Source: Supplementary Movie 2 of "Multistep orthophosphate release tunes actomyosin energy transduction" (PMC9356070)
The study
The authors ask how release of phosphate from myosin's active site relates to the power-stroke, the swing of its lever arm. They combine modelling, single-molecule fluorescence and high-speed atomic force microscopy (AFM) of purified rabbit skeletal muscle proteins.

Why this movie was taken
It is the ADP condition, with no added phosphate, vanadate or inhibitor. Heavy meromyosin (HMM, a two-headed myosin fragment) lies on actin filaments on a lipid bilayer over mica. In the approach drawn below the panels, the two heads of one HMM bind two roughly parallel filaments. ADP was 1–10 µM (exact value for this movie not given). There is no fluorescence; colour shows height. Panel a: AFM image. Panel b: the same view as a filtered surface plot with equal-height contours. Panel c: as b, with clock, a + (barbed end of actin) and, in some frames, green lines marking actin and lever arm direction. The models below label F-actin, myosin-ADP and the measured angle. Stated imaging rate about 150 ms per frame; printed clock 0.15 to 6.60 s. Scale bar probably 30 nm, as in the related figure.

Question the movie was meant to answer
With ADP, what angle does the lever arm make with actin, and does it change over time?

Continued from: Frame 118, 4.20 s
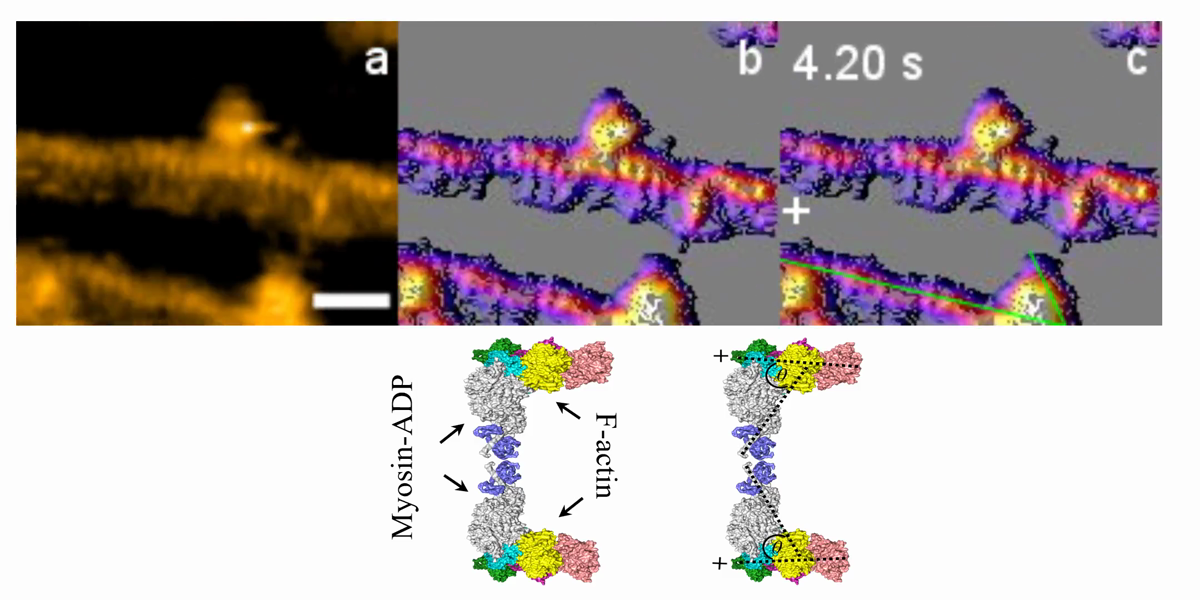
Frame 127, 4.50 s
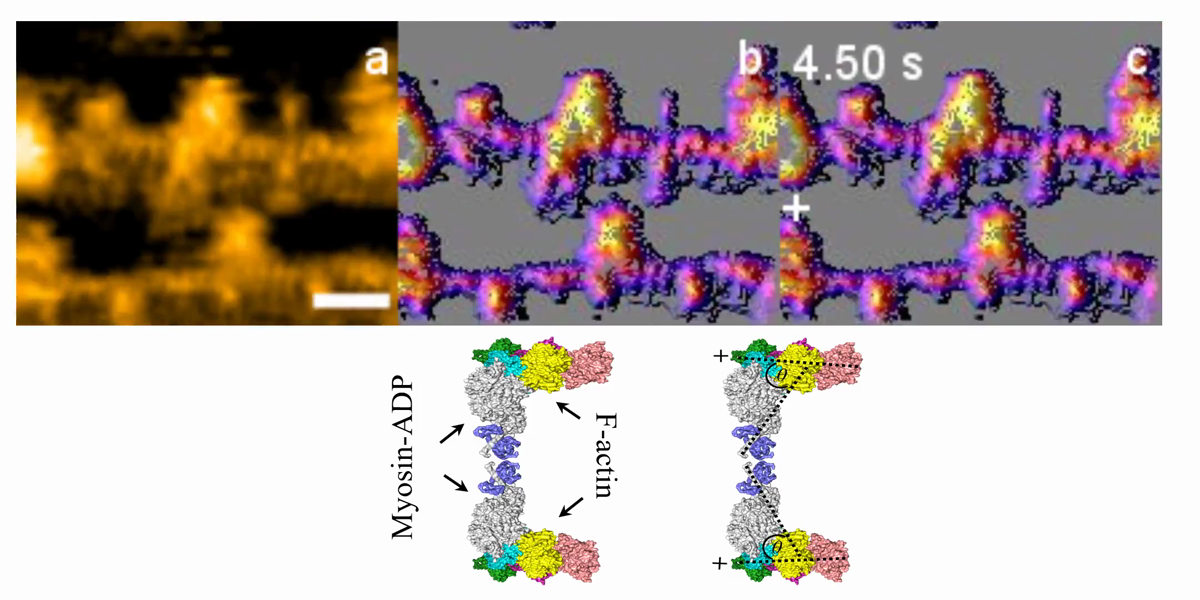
The HMM bridge holds through 4.35 s, then its continuity is lost. At 4.35 s the facing heads keep their places, with faint material again spanning the gap that held only specks at 4.20 s. This supports a flexible, poorly imaged junction. The protein across the central filament also stays anchored.

At 4.50 s both filaments lie at a new slope, and several protrusions appear along them at once. Bound myosins could hardly all rearrange like this in one 0.15 s scan, so the view has probably jumped, or the movie has cut to another region or recording; a strong tip disturbance is also possible. Either way, these masses cannot be treated as the same molecules having stepped.

A broad mass now crosses the central filament and slants toward its lower neighbour and the barbed end, while an upright mass on that neighbour reaches back. They may be paired heads, but the faint material between them does not establish a bridge. With no angle marked at 4.35 or 4.50 s, this gives no evidence of stroke reversal.

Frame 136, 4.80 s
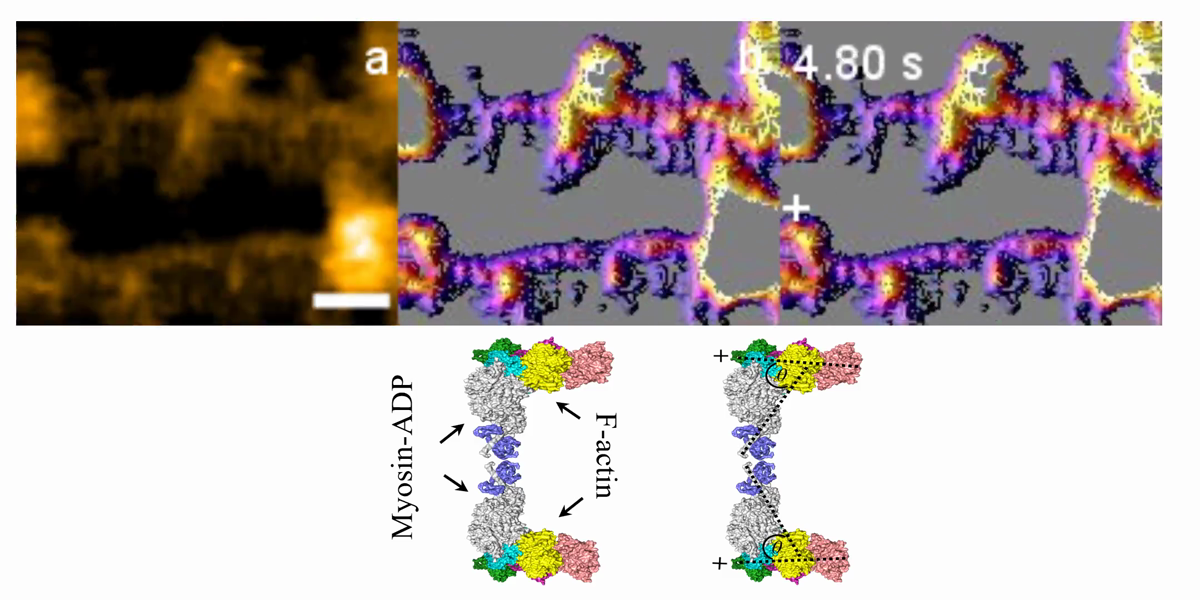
The HMM's two heads hold facing positions for one more scan, then the lower head lets go. At 4.65 s the authors' lines mark both levers leaning toward the barbed end, at about 56° for the upper and 35° for the lower by my estimates. They evidently treat the masses as a pair, though the junction remains faint. The low lower angle would be a stronger post-stroke lean, not a reversal, but its line cuts across a mass that stands nearly upright, so this angle is poorly constrained.

By 4.80 s the lower head is gone from its site, while the upper mass keeps its grip and its slanted extension toward the barbed end. That lean persisting without a visible partner suggests it is not imposed by the second head alone. The upper filament moves about 13 nm and the lower about 7 nm in the same direction, so most of this is a view shift, but the filaments also part by several nanometres as the facing head is lost. Whether the parting pulled the head off or its loss freed the filaments cannot be told.

A very tall mass now sits on the lower filament, about 45 nm toward the pointed end, and reaches toward the central one. It is probably newly arrived HMM or a cluster, since its height and bulk exceed the lost head's; rebinding of that head within it cannot be excluded. The actin dims because this mass resets the height scale.

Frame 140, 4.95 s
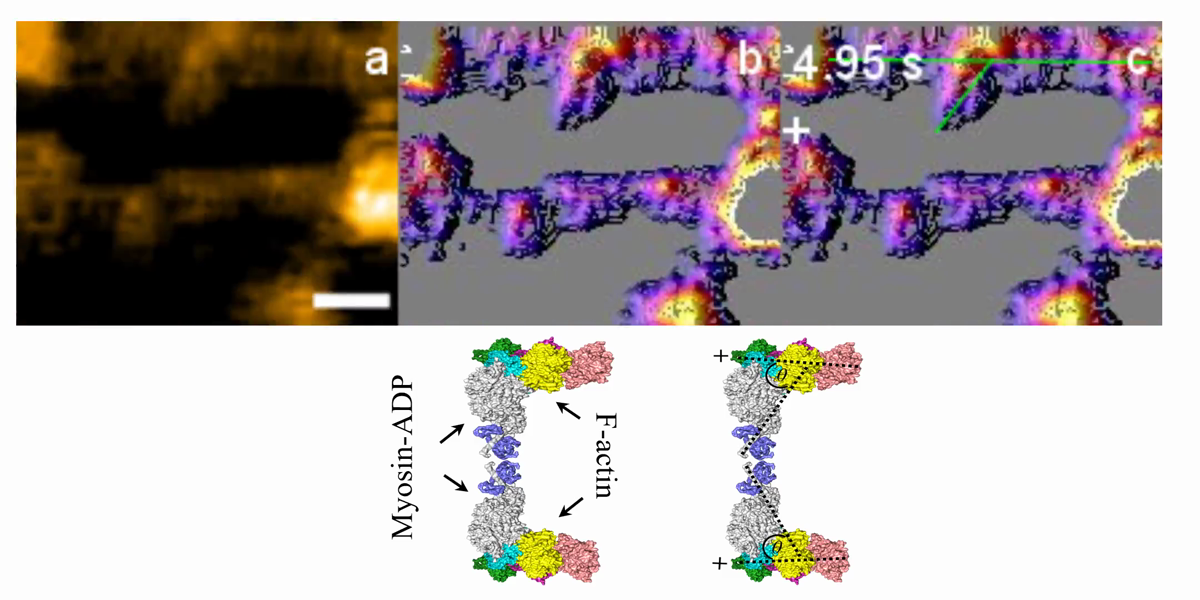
The upper head stays strongly bound without a visible partner, and its lever arm holds the post-stroke lean. The authors' lines put it at about 53° by my estimate, close to the 56° of 4.65 s, when the lower head still faced it. This strengthens the idea that the lean belongs to the bound ADP head itself rather than being imposed by tension from its pair, although one marked frame cannot exclude wobble. No head reappears on the lower filament opposite it.

Both filaments and their attached proteins move the same way in this one scan, the upper by about 20 nm and the lower by nearer 30 nm, sideways to their axes. This is mostly a view shift rather than myosin-driven sliding, with some closing of the gap that opened a scan earlier. The head keeps its place along the actin.

The very tall mass on the lower filament survives a second scan, unlike the brief 2.10 s visitor, so it is probably anchored. Its streaked neck toward the central filament suggests a mobile part, not an established bridge. A broad mass beyond the lower filament was probably brought into view by the shift rather than newly bound.

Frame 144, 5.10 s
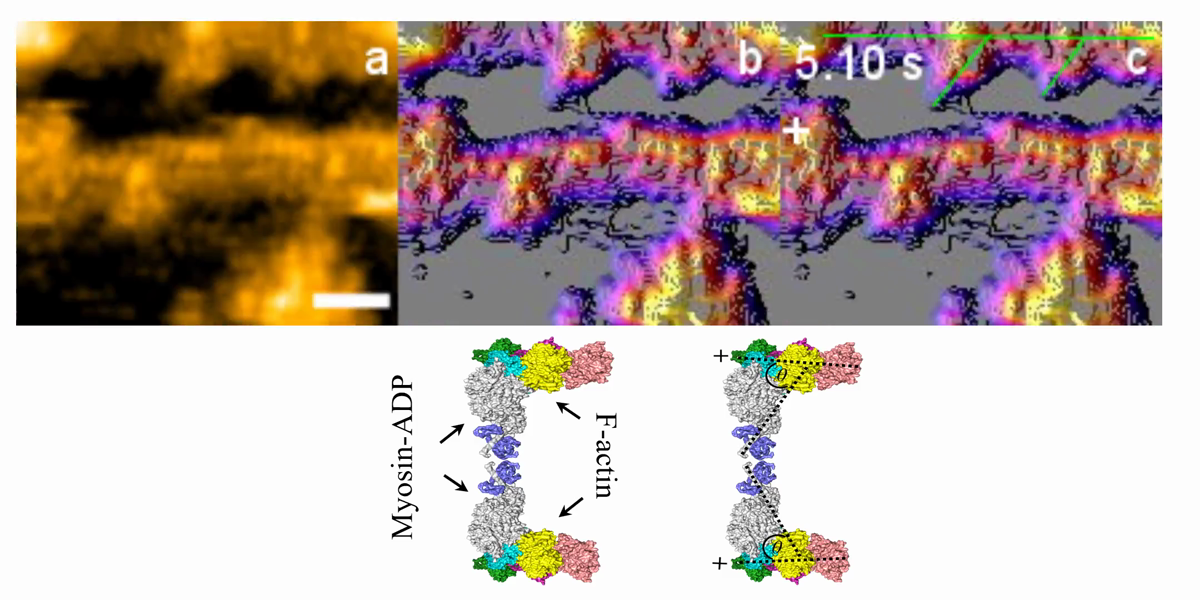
The upper head keeps its strong grip and post-stroke lean, and a second lever on the same filament is now marked leaning the same way. By my estimates the first stands at about 51° to actin, close to 53° one scan earlier, and the newcomer at about 53°. They sit roughly 42 nm apart, about one actin subunit beyond the half-helical repeat of about 36 nm (PMC11296705) that brings similar binding sites back to the same side, so their spacing may reflect the helix only loosely. Because the levers run parallel and their tips do not converge, they are probably heads of different HMMs. Their agreement, with no visible partner on the lower filament, further suggests that this lean belongs to the bound ADP head. No lever was seen hanging here one scan earlier, though a thin protrusion stood near this place on the filament's other side from 4.50 to 4.80 s. The newcomer may therefore have just bound or be protein already there in a new pose.

The very tall mass has largely gone from the lower filament, so it was less firmly held than I suggested. Actin brightens as the height scale resets. Protein beyond that filament now reaches toward it, though the roughly 10 nm view shift exposes more of it.

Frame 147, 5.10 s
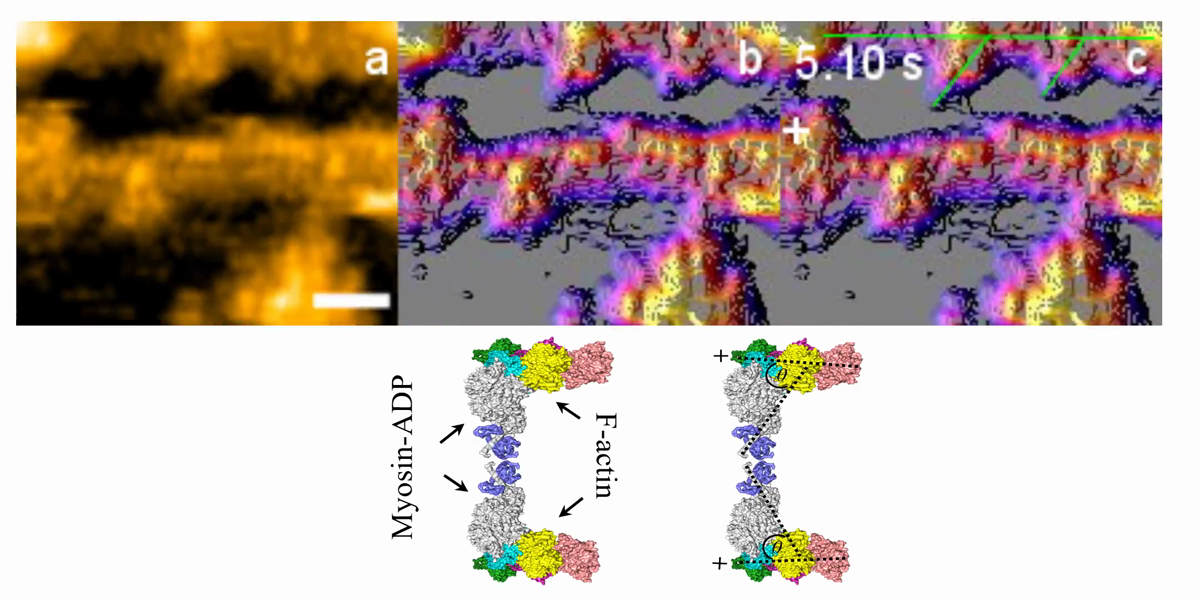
The myosin heads and actin show no new behaviour here, because the printed clock still reads 5.10 s and the filaments, bound proteins and marked levers are unchanged. Even the fine scan texture repeats, which mobile protein under a scanning tip would not do, so this is the same scan shown again rather than a second observation. It therefore adds no time to how long the two parallel levers have kept their post-stroke lean, and their agreement at about 50° and 54° still rests on one scan. The same holds for the protein beyond the lower filament: its narrow contact with that actin cannot yet be called stable binding.

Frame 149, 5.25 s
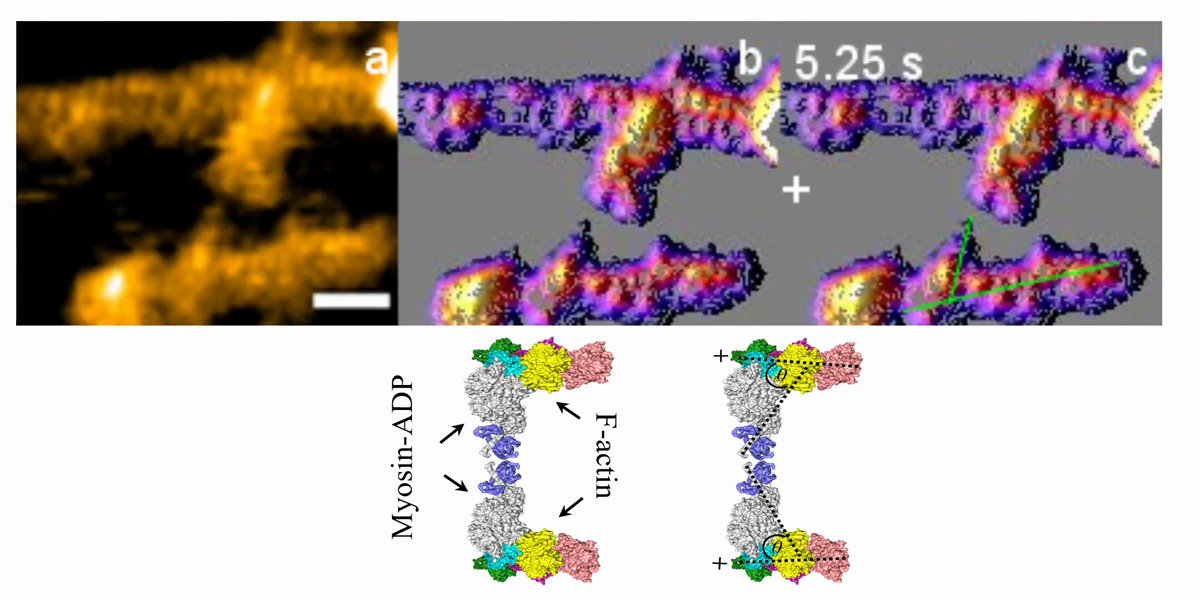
A different set of molecules now seems to be in view, with one HMM probably reaching across two filaments. The actin pair lies at new slopes and every protrusion has a new place after one 0.15 s scan, so this is a jump in the view or a cut, like 4.50 s, and neither marked lever can be followed onward. A bulky mass extends from the upper filament, slanting toward the barbed end at roughly 65–70° by my estimate, though unmarked. A thin projection from the lower filament comes within about 7 nm of it, so pairing is plausible but no bridge is shown.

The authors mark only that thin projection. By my estimate it stands at about 115–120° from the barbed-end direction, making it the first marked lever to lean toward the pointed end, if the + applies to this filament. That resembles a less completed stroke, but tension from a partner, opposite actin polarity or tracing of a thin tip could also explain it. No reversal was observed, because no earlier angle exists for this head.

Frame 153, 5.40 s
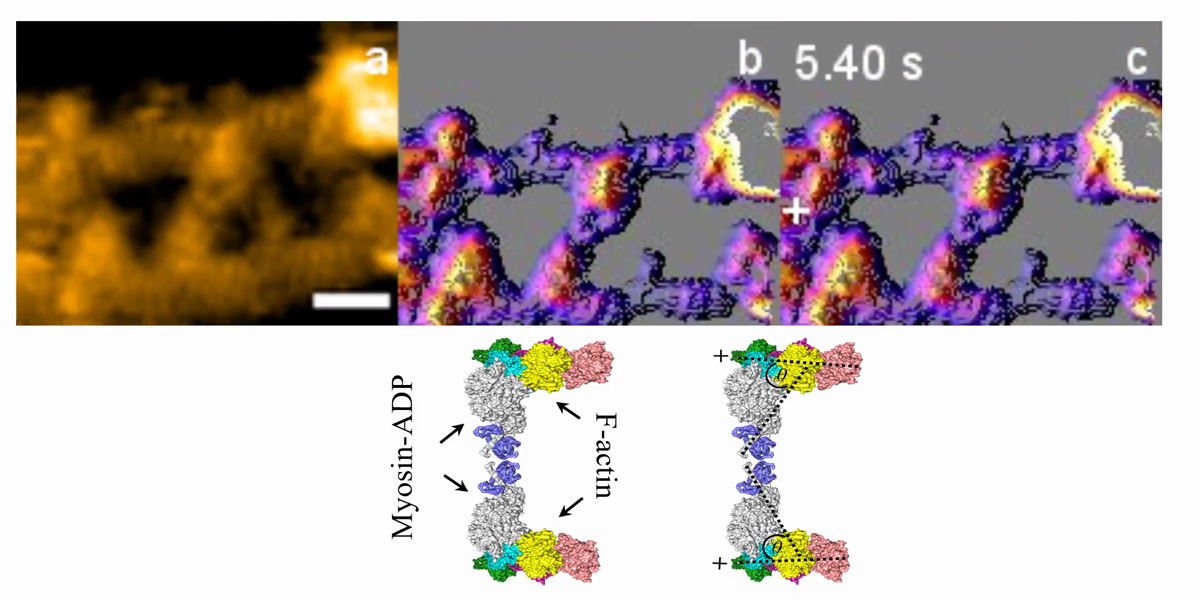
The HMM's two heads now meet across the gap, strengthening the pairing suggested at 5.25 s. The upper head and lower projection both move about 12 nm toward the barbed end, with little change in their spacing along actin. This is probably a view shift, so the same molecules can be followed. The filaments also come roughly 10–15 nm closer, which probably lets the two levers meet; a flexible junction caught better by the tip would also fit.

The bridge runs obliquely: the upper lever leans toward the barbed end, while the lower still appears to lean toward the pointed end, though neither is marked. Its pull toward its partner could explain that unusual lean without a stroke reversal, but contact alone cannot prove it.

A second tapered mass on the lower filament, nearer the barbed end, now almost reaches protein hanging from the upper one, perhaps another pair. The actin dims as a very tall protein cluster enters at the pointed-end side and resets the height scale.

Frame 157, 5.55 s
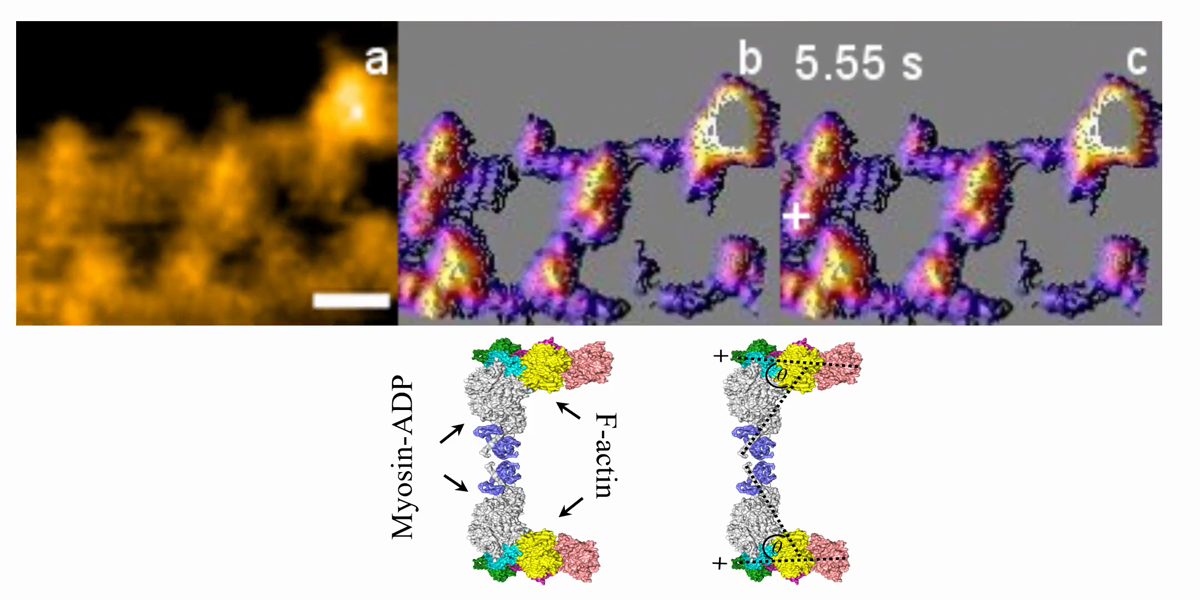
The HMM bridge survives a second scan, so the contact at 5.40 s was more than a chance touch, as expected if both ADP heads are strongly bound. The filaments draw closer: the upper one and its head move about 12 nm toward the lower, which shifts only a few nanometres the same way. That narrowing probably explains why the upper mass now reaches farther across the gap and stands steep, though still leaning toward the barbed end. The lower projection is shorter and rounder and joins it through a narrow neck, perhaps also because the flexible junction was caught differently by the tip. The lower lever looks near upright, with at most a slight pointed-end lean, so the unusual lean of 5.25 s is not growing. Neither lever is marked, and no stroke reversal can be read.

The possible second pair nearer the barbed end now almost touches or touches, still too briefly to call a bridge. A rounded body stands out more on the upper filament's outer side, where only a faint bump showed before, probably loosely held myosin. The very tall cluster remains, so the actin stays dim.

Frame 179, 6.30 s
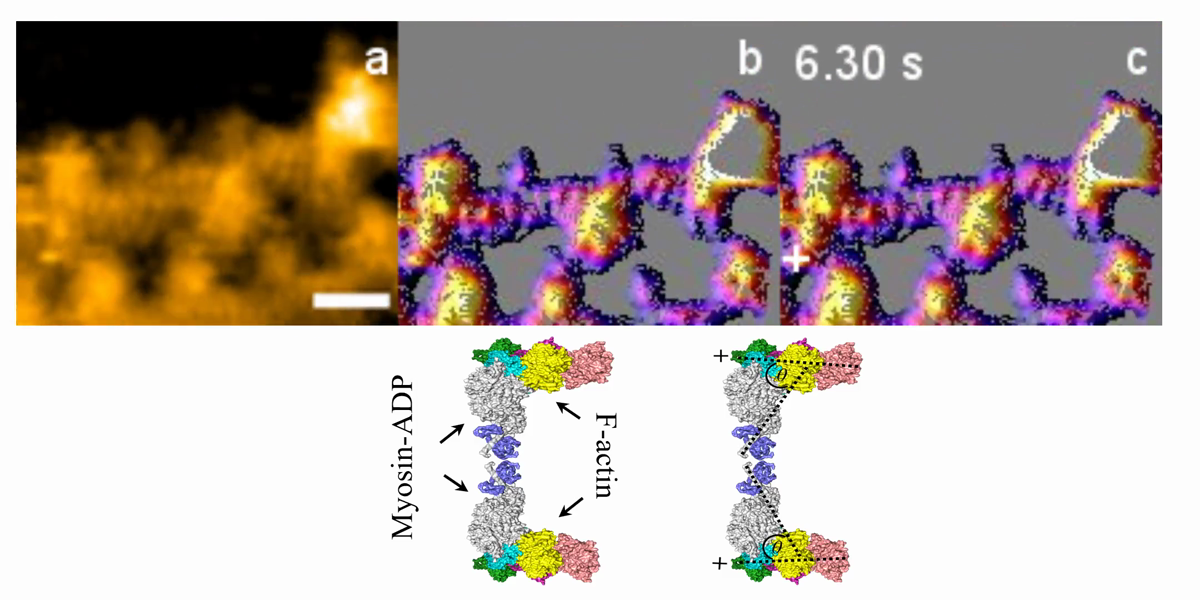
The HMM bridge holds through 6.30 s, about 0.9 s after its heads first met, as expected for two ADP heads bound strongly to their filaments. Contact varies from a thin neck at 5.70 and 5.85 s to barely touching at 6.00 s, then continues, so the junction is probably flexible and unevenly caught by the tip. The upper lever keeps its post-stroke lean: the authors' lines give about 49° at 5.70 s and 46° at 6.00 s by my estimates. The lower lever is unmarked and stays near upright or slightly toward the pointed end, probably strained by its partner; it shows no progressive reversal. Both heads keep their places along actin while the view shifts sideways by roughly 5 nm, now carrying both filaments equally.

The masses nearer the barbed end stay close or in contact, strengthening the case for a second pair. The rounded outer body shrinks to a thin stub, and a small protrusion on the lower filament persists with changing height, both fitting mobile myosin parts.

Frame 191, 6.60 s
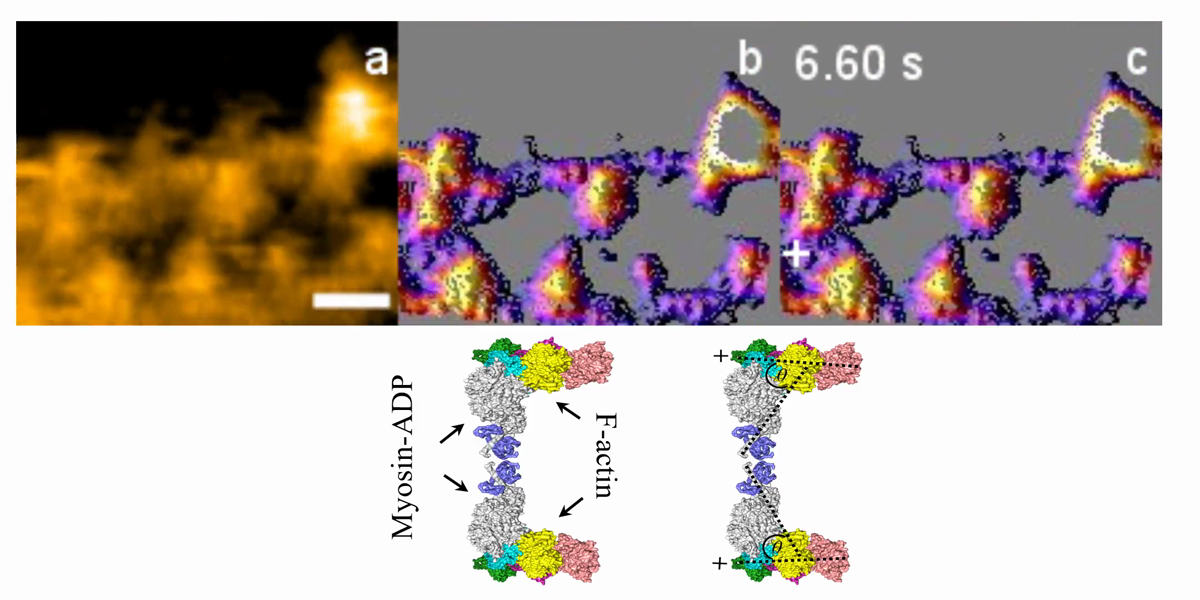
The two heads stay bound to their filaments as the movie ends, but their visible bridge opens. At 6.45 s the upper mass still tapers toward the barbed end and broadly meets the lower one, extending the contact to about 1.05 s. By 6.60 s a gap of roughly 5–8 nm separates them, and the upper mass is shorter and nearly upright. Their spacing along actin is unchanged, so neither has stepped. Probably the tip displaced or missed the flexible junction, although the two could be separate HMMs. Neither lever is marked, so the upright shape is not evidence of stroke reversal. The second pair nearer the barbed end keeps its contact, and the upper actin thins probably because its signal falls near the contour threshold.

Over the movie, every marked lever but one leans toward the barbed end, from about 35° to 72° with a mean near 54° by my estimates, and fluctuates without a sustained trend. This fits post-stroke ADP heads, but only within short stretches, since the view jumps at 4.50 and 5.25 s and nucleotide occupancy is inferred.

